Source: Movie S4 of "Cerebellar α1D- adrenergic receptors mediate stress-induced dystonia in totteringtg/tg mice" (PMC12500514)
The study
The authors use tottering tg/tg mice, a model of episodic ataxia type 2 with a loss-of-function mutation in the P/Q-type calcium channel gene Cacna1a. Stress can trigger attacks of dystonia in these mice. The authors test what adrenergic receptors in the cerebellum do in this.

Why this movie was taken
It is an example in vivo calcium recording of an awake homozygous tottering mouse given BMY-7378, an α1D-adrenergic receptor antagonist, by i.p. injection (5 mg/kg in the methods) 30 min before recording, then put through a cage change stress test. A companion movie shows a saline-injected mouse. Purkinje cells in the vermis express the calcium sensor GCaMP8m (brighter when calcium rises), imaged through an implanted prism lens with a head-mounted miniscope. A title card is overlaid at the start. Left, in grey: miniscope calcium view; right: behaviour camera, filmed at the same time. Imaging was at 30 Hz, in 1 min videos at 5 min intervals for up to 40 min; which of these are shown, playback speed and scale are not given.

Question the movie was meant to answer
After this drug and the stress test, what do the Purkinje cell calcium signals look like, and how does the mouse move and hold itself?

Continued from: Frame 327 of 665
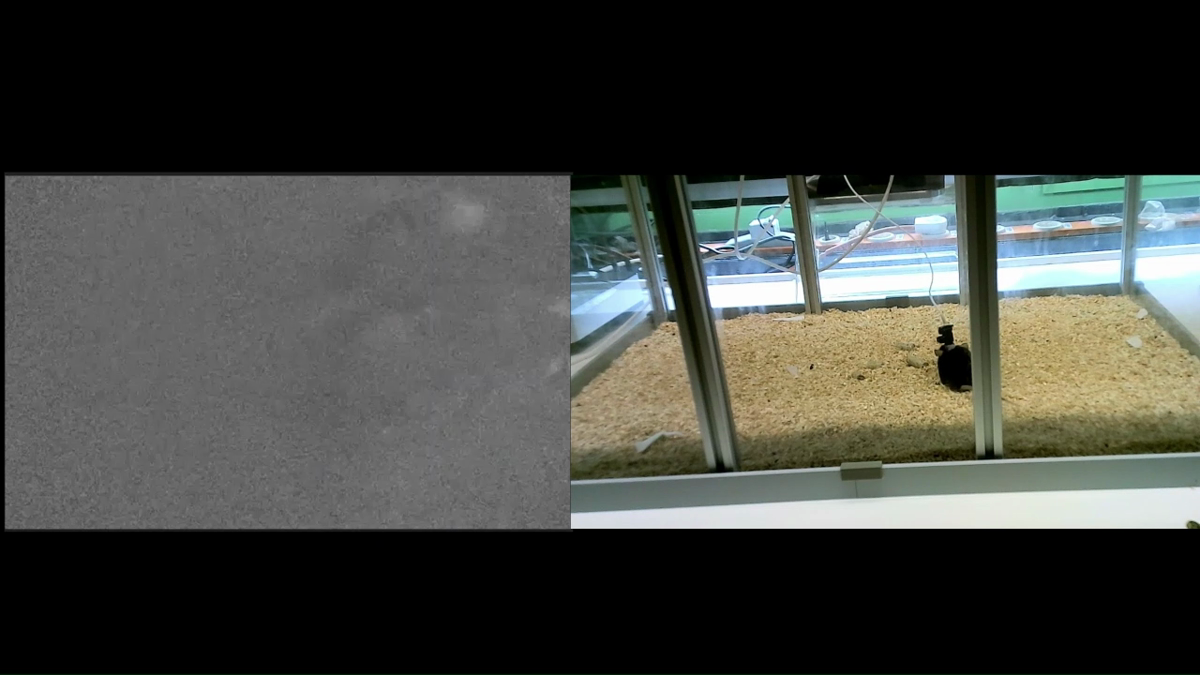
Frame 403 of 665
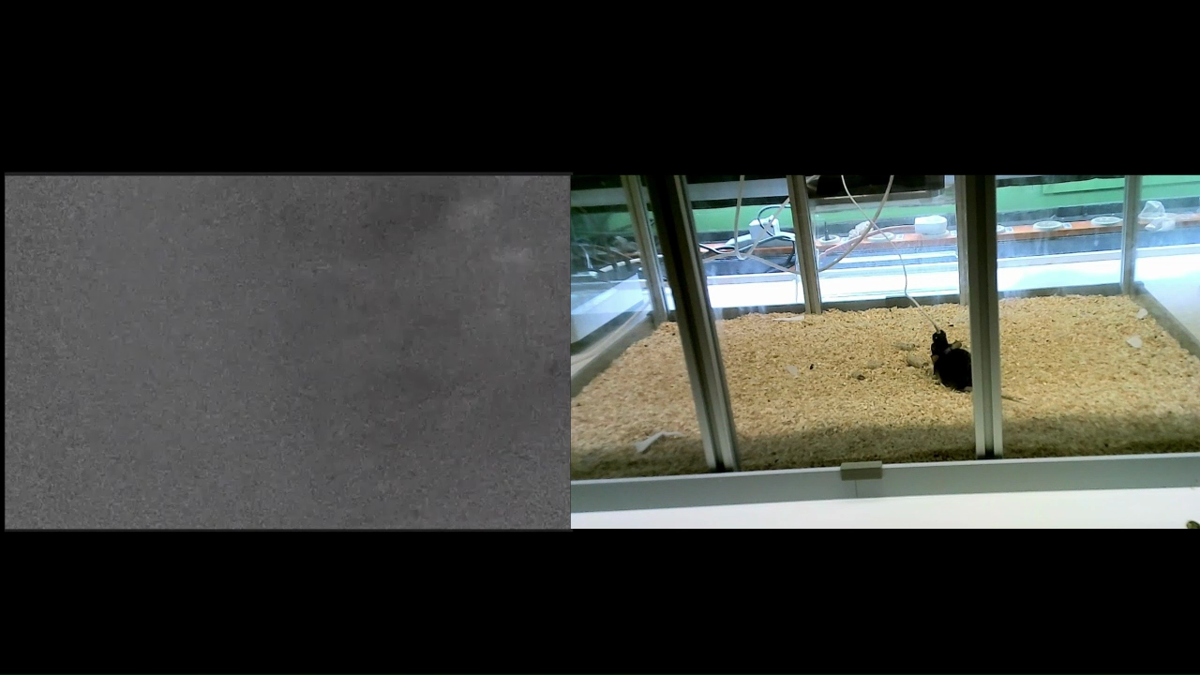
Distinct groups of Purkinje cells are recruited again, at first separately and then in an overlapping run that keeps calcium raised longer than the flash-like events before. The upper margin, the middle oblique strip and bands at the outer edge brighten in turn as weak local GCaMP8m events. Then the outer and lower part lifts, the upper margin follows a few frames later, the centre glows, and the margin and strip brighten again, so most of the region stays raised for nearly twenty frames before falling below the opposite side. Successive volleys into microzones whose olivary inputs are only partly synchronised fit this well. The order also leaves room for spread across the region, and parallel fibre bursts remain possible. Edges and fine detail sharpen at times, so some tissue shift is mixed in, though hardly enough to make the broad rise.

Calcium may have fallen at the end as spiking paused, but background subtraction, blood flow or focus could do this.

The mouse lies almost motionless by the post for about forty frames, and the prolonged rise begins during this stillness, before it lifts and reorients its head. Movement is thus not needed to start it, and no fixed twisting accompanies it, although its limbs remain mostly hidden.

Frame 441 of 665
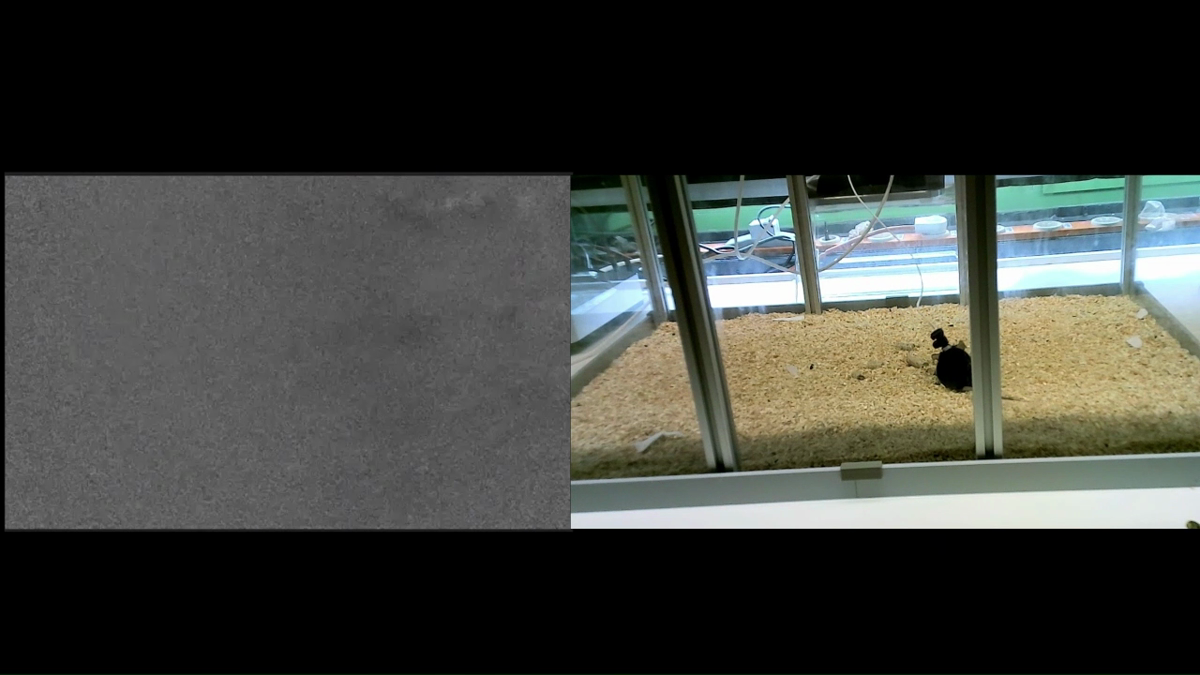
The Purkinje cells sink into the deepest low phase so far, with only small groups still firing, and then begin to recover. Across the responsive region GCaMP8m falls well below the opposite side and stays there for roughly ten to twenty frames, most of all along the upper margin, where cells fired very strongly earlier. Compact spots at the outer edge persist or return during the low, and later the oblique strip and central patches brighten weakly as the darkness eases. Fewer climbing fibre volleys and less spiking would lower calcium in just those cells. A background subtraction that overshoots after the preceding prolonged rise, blood absorption or bleaching could darken the same place, so the low cannot be read as silence.

A small dark spot near the outer edge holds its place while the patches beside it come and go and the head moves. It is probably a vessel, and its stability makes a large tissue shift an unlikely source of these patches.

The mouse keeps its trunk by the post, raises its head, reaches it forward and raises it again. The low coincides with raised-head orienting, not with fixed twisting, but mostly hidden limbs still leave mild dystonia untested.

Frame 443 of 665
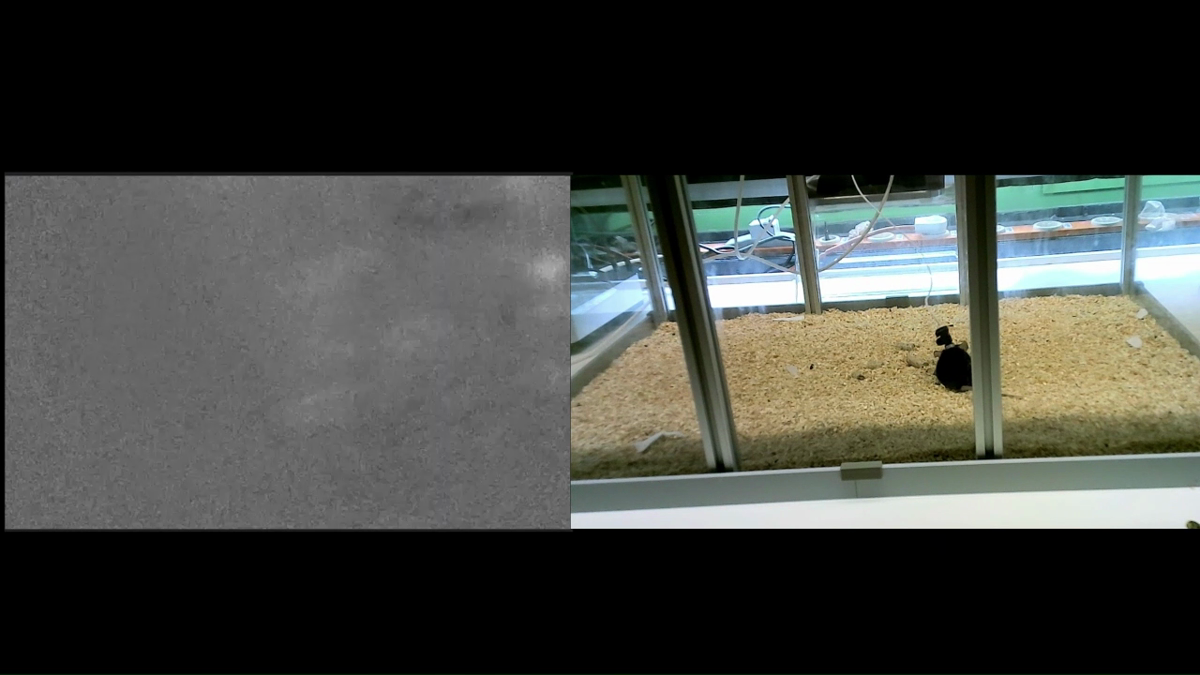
Purkinje cells across much of the responsive vermis fire together again, so the small-group activity of the previous note was another lull between shared events. Within two frames GCaMP8m rises from near baseline, most strongly in a compact group at the outer edge and more weakly in several central patches, with a diffuse glow between them. No front is seen crossing from one group to another, which again favours a synchronous olivary volley through climbing fibres, though spread faster than this sampling would be missed and parallel fibre input may add to it. The unequal brightness could reflect how many cells each microzone recruits, or just focus and labelling.

The centre that had looked darker now brightens with the rest, so its cells had not lost the ability to respond. The small dark spot by the outer edge keeps its place, making tissue shift an unlikely cause. The opposite side lifts only faintly, probably from scattered light or a whole-image change.

The mouse shifts its head slightly over a still, compact trunk, with no visible jerk or twist; its limbs remain hidden.

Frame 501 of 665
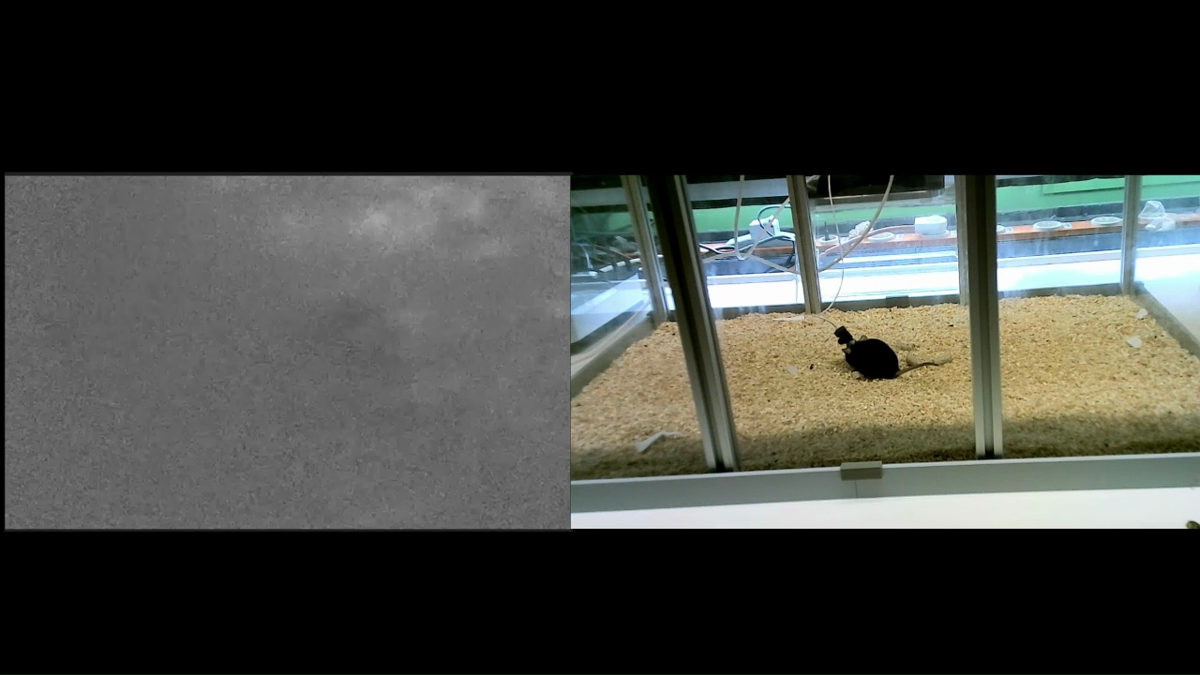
The Purkinje cells drop back from their shared calcium rise and stay near or below baseline in most views while the mouse walks out. Early on, a compact group at the outer edge brightens once more, clearly but briefly; after that GCaMP8m shows only faint streaks and weak spots, and the centre and upper margin lie darkest. A cluster along the upper margin then fires strongly, several neighbouring patches brightening within two frames with weaker ones further in. This would fit a climbing fibre volley confined mainly to a few microzones, although parallel fibre input linked to movement could add to it.

The marginal area that had looked dark now includes bright patches, so that darkness was probably not just a fixed vessel. Lower calcium, background subtraction or tissue shift during walking remain possible. The centre stays comparatively dim, so its recovery at the last shared event was temporary.

The mouse leaves the post for open bedding, stops and reorients its head. Its now unobstructed side view shows a rounded trunk, a supported body and no obvious stiff limb extension or twisting, which strengthens the case against a severe attack. Partly hidden paws still leave mild dystonia or ataxia open.

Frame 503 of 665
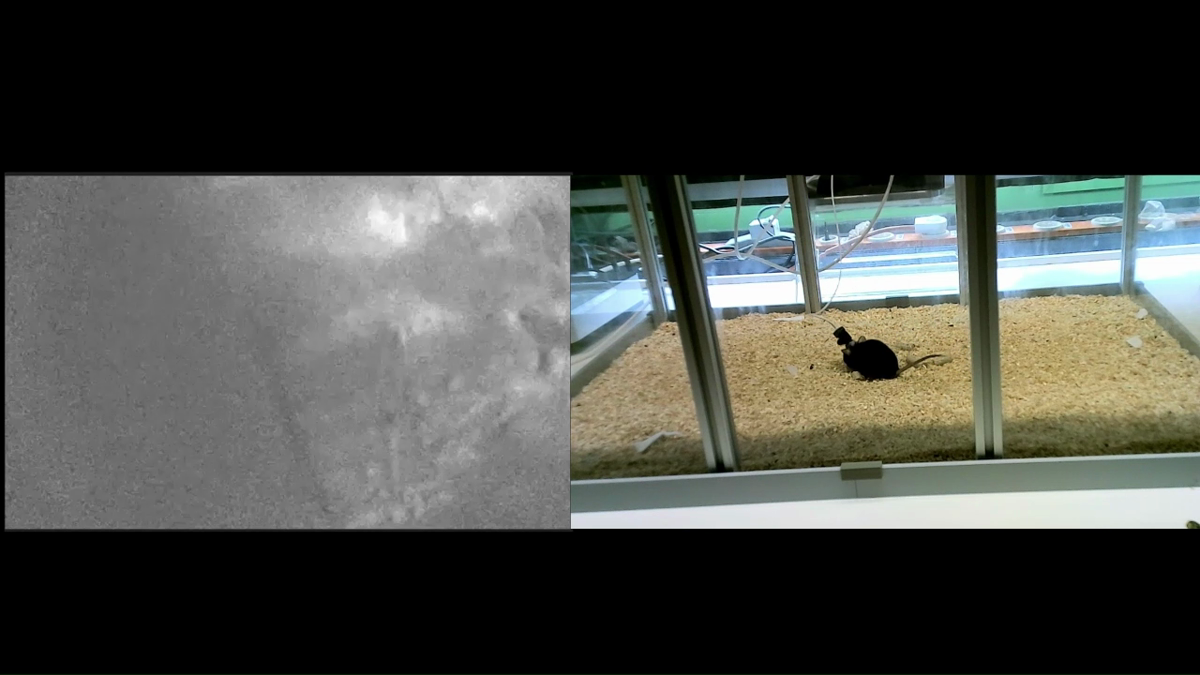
Purkinje cells across most of the responsive vermis now fire together, in the strongest calcium rise so far. Within two frames GCaMP8m brightens much further in the marginal cluster and newly in the central patch and at the outer edge, with a broad glow between them. The previous note's volley "confined mainly to a few microzones" now looks more like the leading part of this larger event.

That order, with the margin already active for a few frames, leaves room for fast spread from it. However, the distant groups brighten within the same step, which still favours near-synchronous climbing fibre input with slightly different onsets, perhaps with parallel fibre input added. Fine texture sharpens at the same moment, with small spots edged in light and dark on the far side and near the outer edge, so the tissue probably also shifts slightly under the lens. A shift could make those fine spots, but hardly the broad glow. The dim centre responds again, while the opposite side rises only slightly, consistent with little in-focus labelling there.

The mouse holds its rounded, supported posture in open view; only its tail shifts slightly. This strong shared activity therefore has no visible dystonic counterpart at this moment, though a delayed or subtle effect remains possible.

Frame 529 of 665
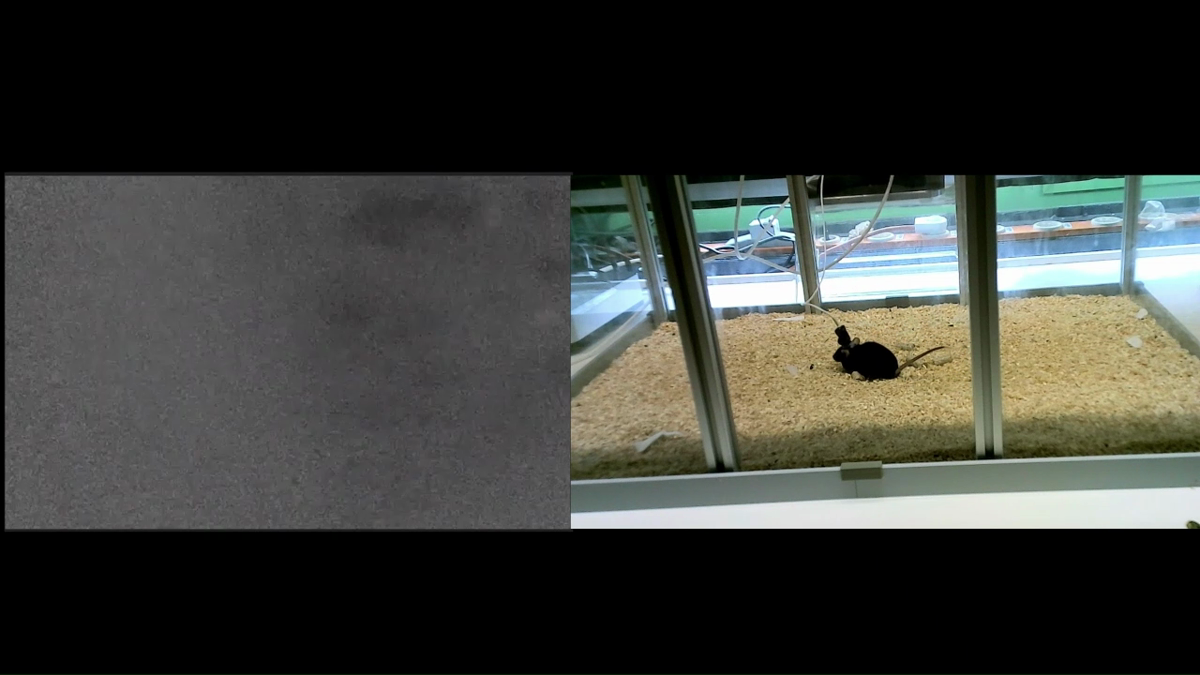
The Purkinje cells clear most of the calcium from their shared event quickly, then fire only weakly and finally fall quiet. The GCaMP8m glow loses nearly half of its excess within two frames, shrinks to its strongest patches and is almost gone about eight frames after its peak. A faint central glow, marginal streaks and a short strip then come and go in different places. This fits a few cells still receiving climbing fibre or parallel fibre input, with no sustained wave.

The marginal cluster that fired hardest ends darker than its surroundings, and the centre darkens too. Reduced spiking after the volley could lower calcium in these cells, but increased blood flow absorbing light, or background subtraction, could look the same. The whole view also dims somewhat, so not all of the fall is local. The paired light and dark edges fade along with the glow, as they would if the tissue settles back into place.

The mouse stays in place, tilting its head slightly over a rounded, supported trunk, its tail held off the bedding. No twisting or stiff limb extension follows the event, which weakens the case for a delayed attack over this interval.

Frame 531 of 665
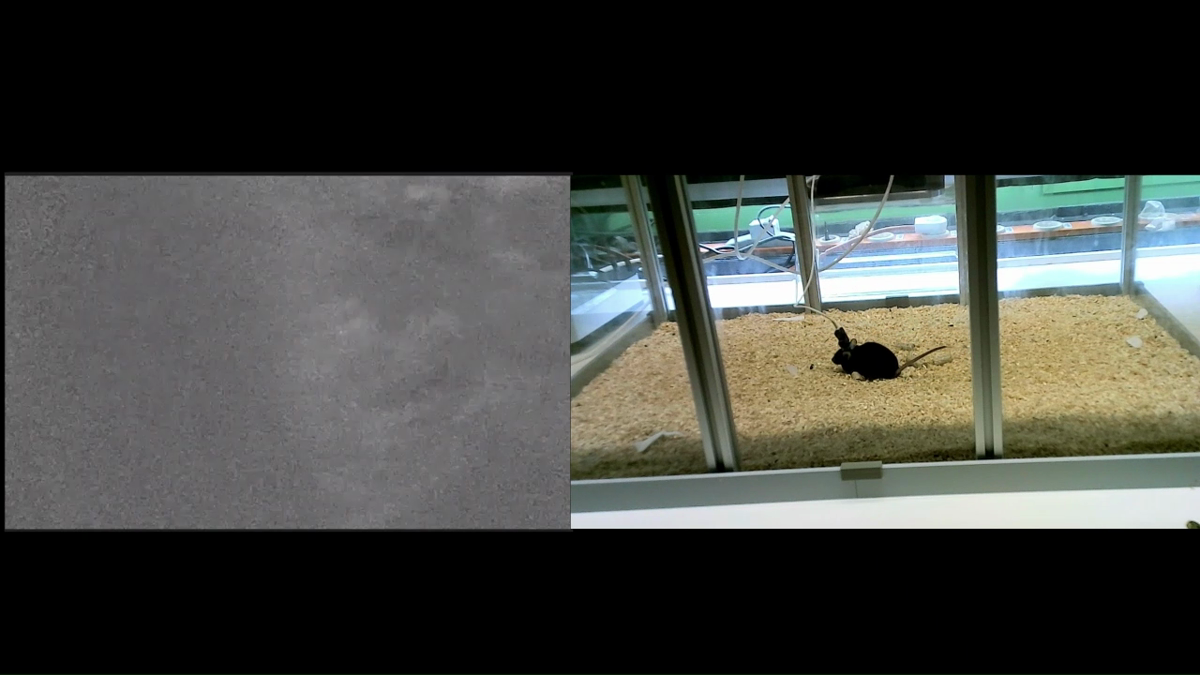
Purkinje cells across much of the responsive vermis fire together again, ending the quiet period within two frames. GCaMP8m rises as a soft, broad glow, strongest in central patches and weaker toward the outer edge and the top margin. Its near-simultaneous appearance in separated groups again fits a synchronous olivary volley through climbing fibres, although shared parallel fibre input or faster, unresolved spread remains possible.

The whole view brightens as well, including the usually flat opposite side. Part of the rise is therefore probably scattered light or a brightness or background adjustment, and only the uneven patches clearly point to local calcium. This quick rebound makes slow blood-flow change a less likely cause of the general dimming in the previous note. The formerly strongest marginal cluster recovers only partly, so recruitment differs from the last shared event.

The mouse barely moves, keeping its rounded, supported posture without visible twisting or limb extension. Gross movement is thus an unlikely source of this event, and no attack accompanies it here.

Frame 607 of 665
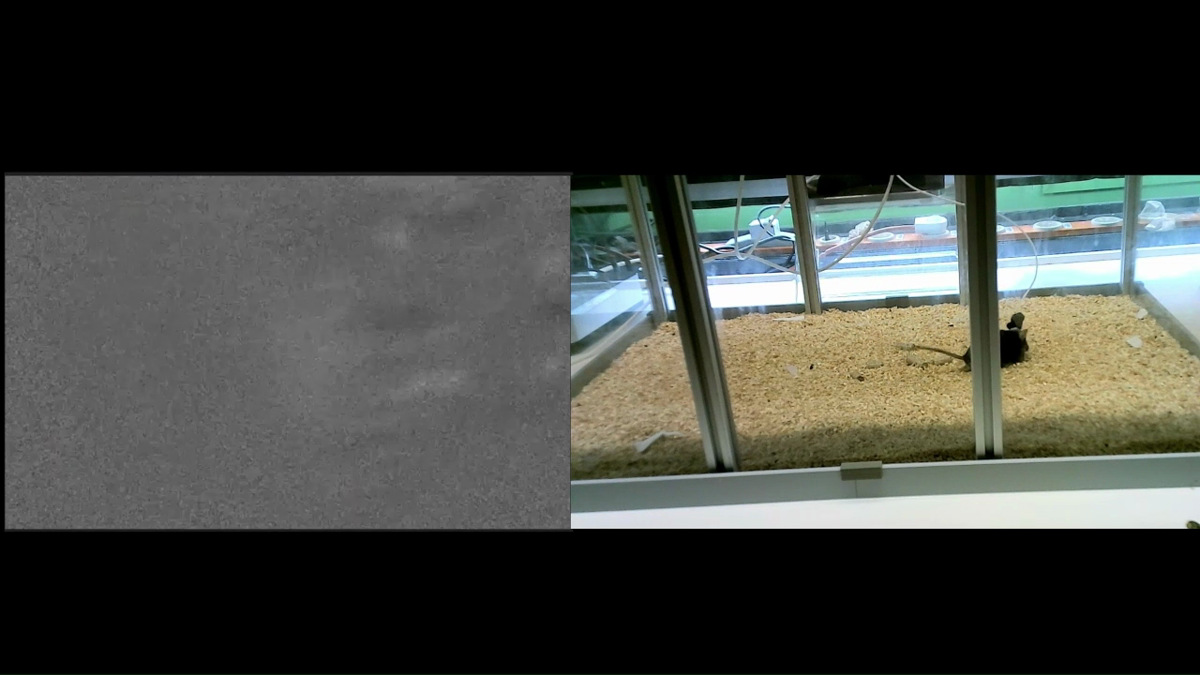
The Purkinje cells first repeat their shared calcium rise several times at falling strength, pass through a deepening low phase, and then become briefly active again while the mouse turns around and walks. GCaMP8m glows in the centre and margins again and again, with dips between, before the central patch and upper margin sink well below the opposite side. A short burst along the upper margin interrupts this low without reviving the centre. A soft broad glow later returns for a moment, the region darkens once more, and a sharper oblique strip appears.

The darkest places are largely those that fired strongly before, so the low probably belongs to the labelled cells: fewer climbing fibre volleys and less spiking could lower their calcium, and bleaching or background subtraction would also act most where the sensor is brightest. Blood absorption or focus may add to it.

The mouse swings from facing one way to the other, walks past the post and raises its head, with its trunk compact and its tail trailing or briefly raised. Lows and brief recoveries both occur during this walk, so walking alone does not set the signal. This directed turn and progress again argue against a severe attack, but mild ataxia remains untested.

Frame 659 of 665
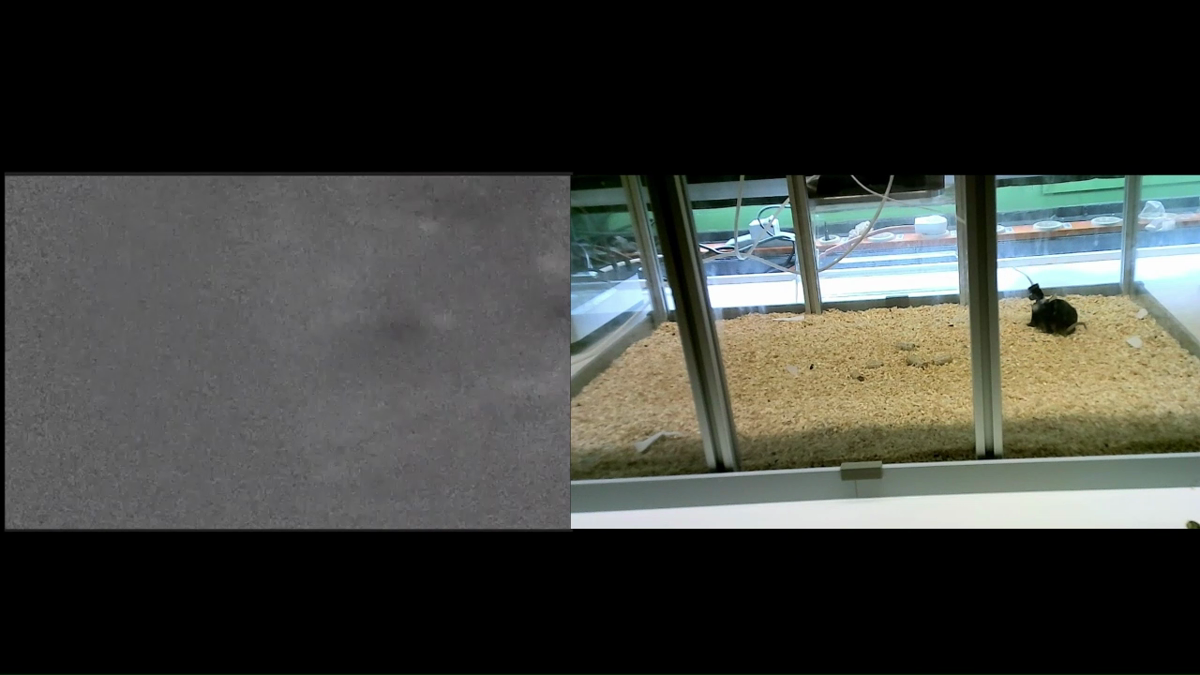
The Purkinje cells lose most of their renewed activity, stay low while the mouse turns around, then recover only weakly. The GCaMP8m oblique strip fades as an upper-margin group brightens. That group then goes dark, weak patches come and go, and a broad central low deepens before faint patches return at the margins. Less spiking and fewer climbing fibre volleys could explain this.

A compact dark core keeps its place even as nearby tissue recovers. It lies over central cells that lit up strongly in earlier shared events, so a fixed vessel is an unlikely explanation. These cells have more probably fallen below their earlier level, through lower calcium, sensor bleaching or a background subtraction that carries the earlier strong signal; local blood absorption could add to it. The movie cannot separate these.

The mouse leaves the post, pivots until it faces back the way it came, and settles with trunk rounded, body supported and head raised. This controlled turn shows no stiff limb extension or sustained twisting, though mild ataxia remains untested. The views so far show intermittent, sometimes shared calcium events without an overt attack, but one treated mouse cannot show that α1D blockade prevented one.

